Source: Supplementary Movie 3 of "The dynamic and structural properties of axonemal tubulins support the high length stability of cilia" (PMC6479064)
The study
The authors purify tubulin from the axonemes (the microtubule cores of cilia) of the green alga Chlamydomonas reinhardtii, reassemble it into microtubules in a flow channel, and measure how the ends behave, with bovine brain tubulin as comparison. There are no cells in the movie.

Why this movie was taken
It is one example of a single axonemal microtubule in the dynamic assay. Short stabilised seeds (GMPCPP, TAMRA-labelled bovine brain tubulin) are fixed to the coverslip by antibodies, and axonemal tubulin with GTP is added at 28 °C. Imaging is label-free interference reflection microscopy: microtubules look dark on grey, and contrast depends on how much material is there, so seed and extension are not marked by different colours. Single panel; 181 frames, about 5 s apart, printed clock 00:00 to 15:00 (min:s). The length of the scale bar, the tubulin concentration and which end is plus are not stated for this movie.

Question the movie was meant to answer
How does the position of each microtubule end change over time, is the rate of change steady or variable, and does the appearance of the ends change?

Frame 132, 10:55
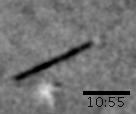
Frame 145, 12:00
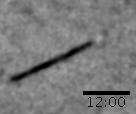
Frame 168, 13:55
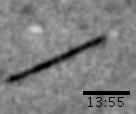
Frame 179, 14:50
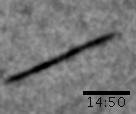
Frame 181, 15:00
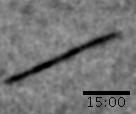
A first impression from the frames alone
A 0.3 scale-bar jump in about 15 s that passes the old pale patch and is followed by a larger patch farther out. Seen: the dark tip is static for minutes up to 12:00. By 12:15 it lies about 0.3 scale bar farther out, dark from the start and slightly off axis. By 12:25-12:50 a brighter patch lies beyond it. Known: material raised off the glass can change from dark to pale in interference reflection. Inference: settling of the visible patch alone cannot explain the jump. Either a long, steeply raised extension had been growing out of view and came down, or a curved, incomplete sheet closed into a tube and straightened while new subunits joined. Both would mean that bursts at this end combine slow hidden assembly with a fast change of shape, so tip position would not report the assembly rate.

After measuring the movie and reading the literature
Microtubule growth bursts may partly be ends landing
A microtubule tip seems to leap about 0.8 µm in 15 seconds; in 2 of 5 such leaps measured the tip mostly turned dark where a pale, probably raised, end already lay, but in this leap and two others the outer edge moved too.

The tests that would decide the cause, height or total labelled length through a jump, could not be run on these movies. The best available test is mixed: in 2 of 5 jumps the outermost visible edge moves much less than the dark tip, and in 3 of 5, including this one, it moves about as far.

The jump itself is real. The dark end sits at 35.5±0.8 px until 12:00, then reaches 48-50 px by 12:15: 0.28 scale bar, about 0.8 µm if the bar is 3 µm. The new stretch has near full contrast from its first frame, and a brighter pale patch then stands farther out. The left end is smooth and no frames repeat. Earlier the dark end had drawn back about 5 px as the patch reappeared, so the pause was not inert.

The authors present this event. Figure 4d matches this movie and its arrows mark this jump and the earlier one. They call these fast growth phases templated by an incomplete tip sheet.

In interference reflection a filament near the glass looks dark and turns pale as it rises (general optics, not measured here). Movie 12 shows that one stretch can switch: its dark end falls back 25 px in 20 s while a pale stretch fills nearly the same place, and later it darkens again. There, and at the last jump of Movie 3, dark tips advance 22 and 15 px while the visible edge gains only 6 and 4.

For the jump in question, the pale patch's outer edge moves about 14 px, as far as the tip. The first reader was therefore right that settling of the visible patch alone does not explain it. A faint dark spot near 51.5 px just before the jump hints at a still higher stretch past the later dark end, but rests on three frames and a position chosen afterwards; even so, 8-9 px of new reach remain unexplained.

I therefore give about 45% to landing of a partly hidden extension, about 40% to the authors' templated assembly and sheet closure, which may occur together, and 10% to plain growth. The TIRF burst of Movie 10 does not decide, because TIRF brightness also depends on height and the display is clipped. Reviewer 2 raised out-of-plane bending for curved tips and was answered with TIRF movies. No pale patches were seen by eye in the brain-tubulin movie, but my detector failed its positive control.

The event is published; what remains is a modest caution about reading tip position as assembly rate.

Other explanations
(a) Authors' reading: fast templated assembly on a stable incomplete sheet that closes and straightens. About 40% as main cause here; a raised sheet closing as it lands fits both. For: visible edge advances with the tip in 3 of 5 jumps; dim curved tips and EM sheets (Fig. 4a,c); TIRF burst in Movie 10. Against: Movie 12 advance and retreat with little change in visible extent.
(b) Plain fast growth of the full tube, about 10%. For: edge advance; Movie 10 advances 38 px (about 2.5 µm) in 25 s while summed green rises from 70k to 117k. Against: about 20 times the mean rate; pale material already ahead of the tip. TIRF also depends on height and the display is clipped; intensity later falls to 78k at nearly constant length.
(c) Pre-formed fragment annealing, about 2%. No approaching object seen; a patch precedes each of three jumps at the same end.
(d) Artefact, under 3%. Left end smooth, no duplicates; the patch moves with the tip and is absent at the left end.

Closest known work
Nearest, opened: PMC6479064 (source, passages). Same event, plotted as fast templated growth; its review file holds the out-of-plane idea for curved tips. Left as new: only the edge-advance comparison and its mixed result, 2 of 5.
PMC9064298 (opened, passages): IRM of brain microtubule growth fluctuations and transient tapers; out-of-focus images can look like tapers. No passage on pale raised ends among those returned.
PMC11451753 (opened, passages): IRM plus TIRF on one microscope, a suitable test instrument; keyword search gave no height result.
PMC6510761 (abstract only): fluorescence interference gives microtubule height; different method, no growth.
PMC7387542, PMC12146719 (abstracts only): bent protofilaments at ends; support rival (a).
Mahamdeh et al. 2018, the IRM method paper, was not found by search and not read; it may show contrast reversal with height.

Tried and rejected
My first draft gave 70% to landing using only the favourable jumps; counting all five lowered it. Edge positions are read from averaged profiles (Movie 3), thresholds (Movie 12) or images (Movie 1), without error bars, and pale and dark edges are not strictly comparable. Two scripts failed on an empty window and were rewritten. The automatic detector of pale patches missed the obvious Movie 3 patch in frames 150-175; its brain-tubulin result is not used. Automatic Movie 1 limits were swamped by background. A first Movie 12 noise estimate (34) mixed in fixed pattern; baseline subtraction gave SD 10. A fixed dark speckle at (44,-6) was subtracted. A frame-wide bright/dark ratio did not separate brain from axonemal movies (0.37 against about 0.39). Total fluorescence in Movie 10 cannot separate assembly from landing.

